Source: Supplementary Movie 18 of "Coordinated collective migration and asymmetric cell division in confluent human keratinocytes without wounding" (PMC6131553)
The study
The authors grow flat, confluent sheets of HaCaT cells, a human epidermal keratinocyte line, make them quiescent by removing serum for 2 to 3 days, then give serum back. They film how the cells move and divide, and follow cell components through mitosis.

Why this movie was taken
It follows lysosomes through cell division in HaCaT cells that carry no transgene. Green is LysoTracker Green, a dye that accumulates in acidic compartments and is used here to label lysosomes; it was added just before imaging, which began 25 h after serum was returned. There is no separate marker for nuclei or cell borders. Single panel; live confocal imaging is likely (the methods give projected z-stacks every 1 to 4 min for such work). The printed clock runs from 0 to 78 min; no scale is given. Circles and percentages in late frames are overlays added by the authors, apparently marking the regions they measured.

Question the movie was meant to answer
Where are the labelled lysosomes before, during and after division, and how is the label distributed between the two daughter cells?

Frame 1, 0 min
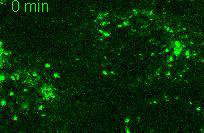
These keratinocytes carry their lysosomes as scattered acidic vesicles, whose V-ATPase pumps protons inward; LysoTracker, a weak base, becomes protonated and trapped there. The signal therefore reports acidity as well as vesicle number, and late endosomes can also take it up. In interphase cells generally, dynein draws lysosomes along microtubules toward the centrosome beside the nucleus, while kinesins carry them outward. Mitosis rebuilds those tracks into a spindle, and each daughter must inherit lysosomes, either by chance from a dispersed pool or through organised positioning. Returning serum to quiescent cells sends many back into the cycle, so by 25 h some should be reaching division; the movie tests where their lysosomes go and how evenly they are shared.

At this moment no cell shows a recognisable division pattern. One cell's lysosomes appear to lie loosely around a broad, label-poor area, probably its nucleus, with a dense cluster to one side that could be a pericentrosomal pool. Another group of vesicles, probably in a neighbouring cell, includes a compact cluster and scattered single puncta. This uneven arrangement fits interphase or the approach to mitosis, but without DNA or border markers, neither the cycle stage nor which puncta belong to which cell is certain.

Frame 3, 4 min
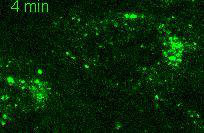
The keratinocytes keep moving their lysosomes, and in the cell with the broad label-poor area the vesicles now gather more strongly on one side. Its lateral cluster enlarges step by step over 4 min into a dense patch of many puncta, while the scattered vesicles along the opposite, upper flank thin out and a short bright row remains along the upper edge. Dynein carrying vesicles toward a centrosome beside the nucleus would explain this gain. Vesicles drifting into the imaged depth, or continued uptake of the recently added LysoTracker, could also contribute.

The neighbouring group keeps its diffuse cluster, loosened in outline, while single puncta around it change position too much between time points to be followed individually. That speed fits active transport on microtubules, though it does not prove it. No paired, mirror-image arrangement or cleavage is visible, so this could be interphase or early preparation for mitosis; lysosome clustering alone cannot distinguish them.

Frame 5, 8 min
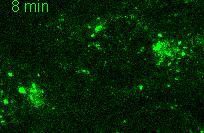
The keratinocyte is travelling with its main lysosome pool behind it, while lysosomes on the far side of its label-poor area redistribute. The large cluster draws into a compact, lobed mass at 6 min, and by 8 min its outer side has loosened into separate puncta. It shifts in the direction of the label-poor area, but that rounded territory moves the same way by about the same amount, so the gap between them does not close. The neighbouring group also shifts the same way, as expected in a migrating sheet, although stage drift could add to it.

The bright row on the upper rim moves much faster, ending as a smaller group toward the opposite, leading side, with only a faint arc of vesicles left behind. Because it outruns the cell's own displacement, transport on microtubules around an intact nucleus is likely. One guess is that separating centrosomes are drawing lysosomes into two pools before mitosis, but the pools are very unequal and ordinary interphase traffic could look the same.

The neighbouring group also tightens, with a large bright punctum beside its cluster. No division is visible yet.

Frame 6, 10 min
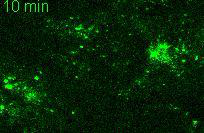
The keratinocyte continues to concentrate its main lysosome pool, which over these 2 min contracts into a denser mass with a ragged, roughly radial outline, while some puncta stay behind on its outer, trailing side. Convergence of vesicles along microtubules on a centrosome would give this focused shape, though the centrosome itself is unlabelled. The pool's small displacement toward the label-poor area is matched by that territory and by the neighbouring group, so it reflects movement of the whole cell, or of the sheet, more than a gain on the territory.

The smaller opposite pool moves farther and breaks into several puncta, so it is not condensing into a matching second cluster. That weakens, without excluding, the guess that two separating centrosomes are each collecting lysosomes. Its larger displacement also shows that vesicles on the leading side rearrange within the cell.

The neighbouring group's tightening did not last: its cluster shrinks to a diffuse core with puncta strung out beside it, probably through vesicle dispersal or a change in depth. No division is visible yet.

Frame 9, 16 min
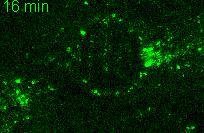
The keratinocyte moves onward as a unit, with its lysosomes arranged around a single rounded territory and one dominant pool pressed against the trailing side. The pool, the territory and the neighbouring group all advance in the same direction at similar speeds, so pool and territory stay in contact. By 14 to 16 min the pool has a nearly straight inner edge, with its puncta looser on the outer side, as if the vesicles were stopped by something solid. An intact nucleus with a pericentrosomal pool behind it would explain this.

The smaller opposite pool has dispersed into separate puncta, and from 14 min vesicles mark both the upper and lower margins, so that by 16 min they trace a broken ring around the territory. Vesicles probably travel along microtubules skirting the nucleus; the few faint puncta inside could lie above or below it.

The dispersal further weakens the guess of two centrosomal collections. No division is visible. The shared direction suggests collective migration of the sheet, with stage drift as a possible contributor.

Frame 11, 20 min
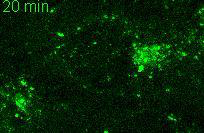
The keratinocyte keeps recruiting lysosomes into the pool behind its label-poor territory. Over 4 min the pool covers about a third more area and gains about a third more total signal at unchanged average brightness, so it grows rather than merely spreading out. It becomes a broader, more granular patch, and a bright clump sits at its lower edge by 20 min. Dynein bringing in vesicles that then jostle around a centrosome would explain this; deeper vesicles entering the imaged layer or continued dye uptake could add to it.

The inner edge moves forward, but the territory moves forward with it, so the cell is travelling and the pool is not invading the nucleus. The bright puncta of the lower margin have largely gone by 18 min. A faint rim around the territory remains, clearest as an upper arc at 20 min, so single vesicles come and go along a boundary that lasts, probably the nuclear margin.

The neighbouring group keeps its place relative to this cell as both move. With no second matching pool and no cleavage, division is still not evident.

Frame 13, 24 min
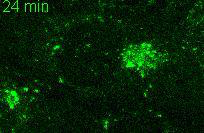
The keratinocyte carries its main lysosome pool along behind the advancing label-poor territory, and the pool keeps its contact with that boundary. At 22 min the pool draws into a compact, rounded mass; by 24 min it has broadened again and holds still more label, with fewer loose puncta trailing on the outer side. Dynein hauling stragglers toward a centrosome that moves with the nucleus could explain this. The territory shifts at least as far as the pool over this step, so nothing here shows the nucleus yielding to the vesicles.

The bright clump beneath the pool stands apart at 22 min. A bright patch in the pool's lower inner corner at 24 min may be that clump rejoining it, but its identity is uncertain.

The faint upper arc is still present at 24 min, part of a thin rim around the territory that fits an intact nuclear margin. Opposite the pool, on the leading side, only a few puncta persist, giving no matching second collection. The neighbouring cluster changes shape again as it moves along with this cell, and no cleavage is visible.

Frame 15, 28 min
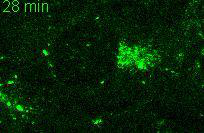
The keratinocyte keeps its main lysosome pool focused against the rear of the label-poor territory while reshuffling vesicles within it, as expected if they remain tethered to a microtubule-organising centre but free to move around it. Pool and territory still move forward together, more slowly by 28 min. The inner front is nearly straight at 28 min, and a thin rim can still be followed around the territory, which suggests that an intact nucleus excludes the vesicles. At 26 min the pool opens into clumps with gaps and loose outer puncta; by 28 min these gaps have largely filled and its outer side tapers. If the bright lower clump is the same one, it lags outward, so the pool is not carried as one rigid body.

Across the territory, one bright punctum heads a short curved string by 28 min, perhaps vesicles following the nuclear margin, while the upper arc has almost gone.

The neighbouring cluster breaks into separate puncta as it reaches the edge of the imaged area, so part of its apparent loss is departure from view. No second matching pool or cleavage is visible.

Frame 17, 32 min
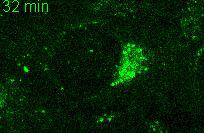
The keratinocyte abruptly reshapes its main lysosome pool, which stops being a block facing the label-poor territory and begins to extend along its margin. By 30 min vesicles on the outer side have drawn in and the inner edge is still straight. By 32 min the pool is a slanted wedge with a narrow tail of puncta along the lower flank of the territory, and few stragglers remain behind it. The territory itself has nearly stopped advancing, so this is now movement of vesicles within the cell. Vesicles on microtubules that skirt a curved nucleus could produce the tail. Cell rounding or early remodelling of microtubules for mitosis would fit both the reshaping and the halt, but lysosomes alone cannot show which.

The territory is still rounded and clear, with a faint rim, and its upper arc reappears as a thin row by 32 min. On the leading side, the bright punctum, if it is the same one, moves away from the territory; it stays solitary, so no pool matches the trailing one.

The neighbouring group has mostly left the imaged area. No cleavage is visible.

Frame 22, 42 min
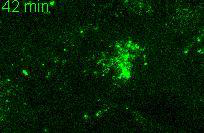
The keratinocyte loses the boundary that had kept its lysosomes out of the label-poor territory, the best sign so far that its nuclear envelope is breaking down. At 32 to 34 min a faint rim still surrounds the territory; it can no longer be followed from 36 to 38 min, and the territory's dim interior brightens by about a fifth as fine puncta appear inside it. From 32 to 36 min the wedge stretches into a slanted band whose lower end frays; by 38 min that end forks, and at 40 to 42 min the formerly straight inner front is ragged. Microtubules reorganising into a spindle could carry or release vesicles into the opened space. Vesicles passing above or below an intact nucleus, or a nucleus moving out of the imaged depth, could look similar.

The pool's forward movement, shared earlier with the whole cell, ends by about 38 min, as expected if the cell stops migrating and rounds up.

The pool does not simply disperse: a dense clump persists at its lower end, possibly vesicles held near a centrosome or spindle pole. The far-side bright punctum now stays roughly in place, and no matching second pool or cleavage is visible.

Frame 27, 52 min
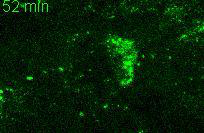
The keratinocyte draws its lysosomes back into one pool and wraps that pool around one side of a clear space smaller than the earlier territory. A small spur of vesicles remains at 44 min and has mostly retracted by 48 min, but the old territory does not return: its large rim stays absent and scattered puncta and haze persist across most of it. The pool then lengthens. Its dense lower clump thins into a tail by 48 min, and by 50 to 52 min the tail hooks inward while the upper end broadens the same way, making a cup.

An intact nucleus would be expected to regain its former outline. A compact spindle with its chromosomes, which largely excludes larger organelles in other mitotic cells, explains the smaller space better, though DNA and microtubules are unlabelled. Cell rounding might also press the vesicles into a crescent.

The far-side bright punctum moves slightly inward, which would fit a leading side retracting as the cell rounds. With no matching pool or cleavage, nearly all the concentrated label remains on one side; if the cell divides across this axis, the daughters could inherit it unequally.

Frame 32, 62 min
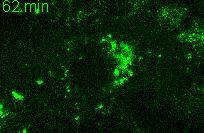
The keratinocyte breaks its cup of lysosomes into clumps without giving up their one-sided placement. By 54 min a gap divides the upper and middle parts, and by 56 min the pool is lobed. From 58 to 62 min the middle fills in again, while an upper string and a lower clump still curve around the clear space. A compact bright clump persists at the inner edge from 56 min, so some vesicles probably move as a group, tethered together or sharing a local microtubule track. Fusion is possible but cannot be resolved.

The clear space becomes sharper, and by 58 to 62 min a sparse column of puncta lies along its opposite side. The space they enclose is about two thirds as wide as the early rounded territory, which fits a spindle and its chromosomes better than the original nucleus. These puncta are far too few to form a matching pool.

The bright far-side punctum keeps creeping inward, so the cell may still be rounding. Farther out, a large bright body appears by 58 min and persists, probably in a neighbouring cell. No cleavage is visible, so inheritance remains untested.

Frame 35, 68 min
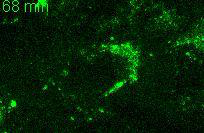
The keratinocyte suddenly pushes its lysosome pool outward and thins it around a widened clear territory, the first change here fast enough to suggest anaphase. Until 66 min the pool stays thick and lobed, while its lower clumps separate and tail off along the margin. Within the next 2 min the middle moves away from the territory and narrows to an arc, the upper part stretches along one flank, and the lower clump becomes a straight streak of vesicles, nearly detached from the arc.

In dividing cells generally, anaphase elongates the spindle and drives chromosomes poleward, which could sweep excluded lysosomes against the cortex. The streak may follow a microtubule bundle or the cell edge. Abrupt rounding, or a shift of an intact nucleus, could look similar, but a static nucleus no longer suffices as an explanation.

The far side still has only sparse puncta. No cleavage is visible, yet division along this axis would give one daughter most of the label.

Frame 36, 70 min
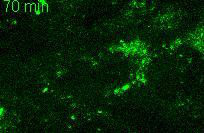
The keratinocyte carries nearly its whole lysosome arc farther outward in 2 min, as expected if late-anaphase spindle elongation is driving the future daughters apart. The upper arm, the middle and the lower streak all shift the same way by a similar amount, while the far-side bright punctum hardly moves and a fainter one near it may shift slightly the opposite way. Drift of the whole field therefore cannot explain the movement, although migration of this cell or displacement of an intact nucleus still could.

The pool also loosens as it travels. The upper arm broadens into a granular patch, the middle thins to a broken chain of puncta, and the streak shortens to two bright clumps. Vesicles are probably redistributing around a chromosome mass as microtubules reorganise, so the pool is less pressed into a tight rim than at 68 min.

The territory remains clear and the far side sparsely labelled. No cleavage furrow can be seen, so unequal inheritance remains a prediction.

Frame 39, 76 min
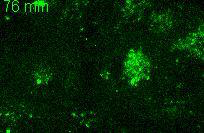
The keratinocyte now gathers its lysosomes into two separate, very unequal collections, the clearest sign so far of late division. By 72 min the upper arm has drawn back into a compact patch and the lower streak has shortened toward the rest of the arc. The two parts join by 74 min and form one dense oval by 76 min, so the arc no longer wraps the clear territory. Across that territory, the bright far-side punctum and its fainter companion come together by 74 min into a small cluster, with a few puncta left between the two collections.

Telophase would explain this: a closing furrow confines cytoplasm to each daughter while dynein regathers vesicles around each centrosome. In other cells lysosomes recluster rapidly around microtubule-organising centres in telophase (PMC8414588). Neither furrow nor centrosomes are labelled here, and a neighbouring cell could own the small cluster.

The far-side punctum, which had crept inward for about half an hour, reverses and moves outward between 70 and 76 min, opposite to the large pool's displacement. That reversal supports its belonging to the second daughter; if so, inheritance is strongly unequal.

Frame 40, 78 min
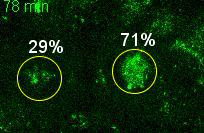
The two daughter keratinocytes end the movie with very unequal shares of lysosomal label: the authors circle the two collections and assign 71% to the dense pool and 29% to the sparse cluster. This supports reading both as products of one division and makes a neighbouring cell's ownership of the small cluster less likely, although no furrow or cell border is labelled.

Over these 2 min the large pool stays cohesive but becomes more granular, while the small cluster loosens into two faint groups and its bright punctum dims, through vesicle movement or a change in depth. A few puncta remain between the collections, nearer the large pool and outside both circles; they could lie near an intercellular bridge or belong to the larger share.

The skew probably follows from the one-sided pool present long before separation, on the side that trailed while the cell moved. The published split matches the total signal in the two circles, about 70:30 in these frames, without removing background. Subtracting the surrounding haze raises the large share to roughly 80%, so the vesicles themselves are shared more unevenly than the overlay suggests. LysoTracker intensity also depends on acidity, so neither figure is a lysosome count. One division cannot show whether the bias is regulated or chance.

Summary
HaCaT keratinocytes trap LysoTracker in acidic, mainly lysosomal vesicles, which motors are known to move along microtubules. At 0 min one cell holds a dense lateral cluster and scattered puncta around a label-poor area. Until about 28 min this cell, its label-poor territory and a neighbouring group all move the same way, as in a migrating sheet, with the growing pool kept against the territory's trailing side; stage drift may contribute. A thin rim and the pool's straight inner edge suggest an intact nucleus, and dynein probably focuses the pool near a centrosome. The pool becomes a wedge at 32 min. Between 34 and 38 min the rim is lost, vesicles enter the territory and the cell stops advancing, consistent with nuclear envelope breakdown and rounding. The pool then forms a cup around a smaller clear space, sharpest at about 62 min, consistent with a spindle and chromosomes. From 66 to 70 min the pool thins and moves outward, consistent with anaphase. By 76 min it has regathered into a dense oval, with a sparse cluster opposite, consistent with telophase. At 78 min the authors assign these collections 71% and 29%. Mitotic stages are inferred, because DNA, spindle and cell borders are unlabelled. In a companion movie of this study with labelled nuclei, chromosome condensation into a ring to anaphase takes about 40 min, close to the roughly 30 to 34 min inferred here.

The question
The movie answers this largely. Before the inferred division, most concentrated label lies on one side of the label-poor territory, behind it as the cell moves (16 and 28 min). During probable mitosis it stays there as a clumped crescent (62 min), then thins and shifts outward (66 to 70 min), with no matching pool opposite. Afterwards, two separate collections remain (76 to 78 min), and the overlay gives 71:29. That split matches total signal in the circles without background removal; subtracting the haze gives about 80:20, so the vesicles are shared even less equally. Placement over time is clear; exact stage timing and cell ownership of the small cluster are not. The percentages describe dye signal, not lysosome number, and one division cannot establish how common or regulated the bias is.

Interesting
First, the lopsided pool exists by 16 min, about an hour before the final measurement, and it trails the moving nucleus. The lysosome-rich daughter therefore forms on the former rear side, in line with the authors' statement that lysosomes go selectively to the rear-derived daughter. I am confident of the order, less so of migration versus drift, and not of the cause. Centrosome, DNA and membrane markers across many divisions, with brief dynein inhibition before mitosis, would test it.

Second, the large territory loses its rim at 34 to 38 min and never regains its former size or clarity; a smaller clear space replaces it. Nuclear envelope breakdown followed by spindle exclusion explains this best, with moderate confidence, since a shift in depth could mimic part of it. Lamin and tubulin markers with full z-stacks would decide.

Third, a bright punctum on the leading side creeps inward from about 42 to 70 min and then reverses outward as the two collections separate. It may report rounding of the cell followed by separation of the second daughter. My confidence is moderate to low, since the cell that owns it is unmarked. A membrane marker, and LAMP1 to label lysosomes independently of acidity, would help.

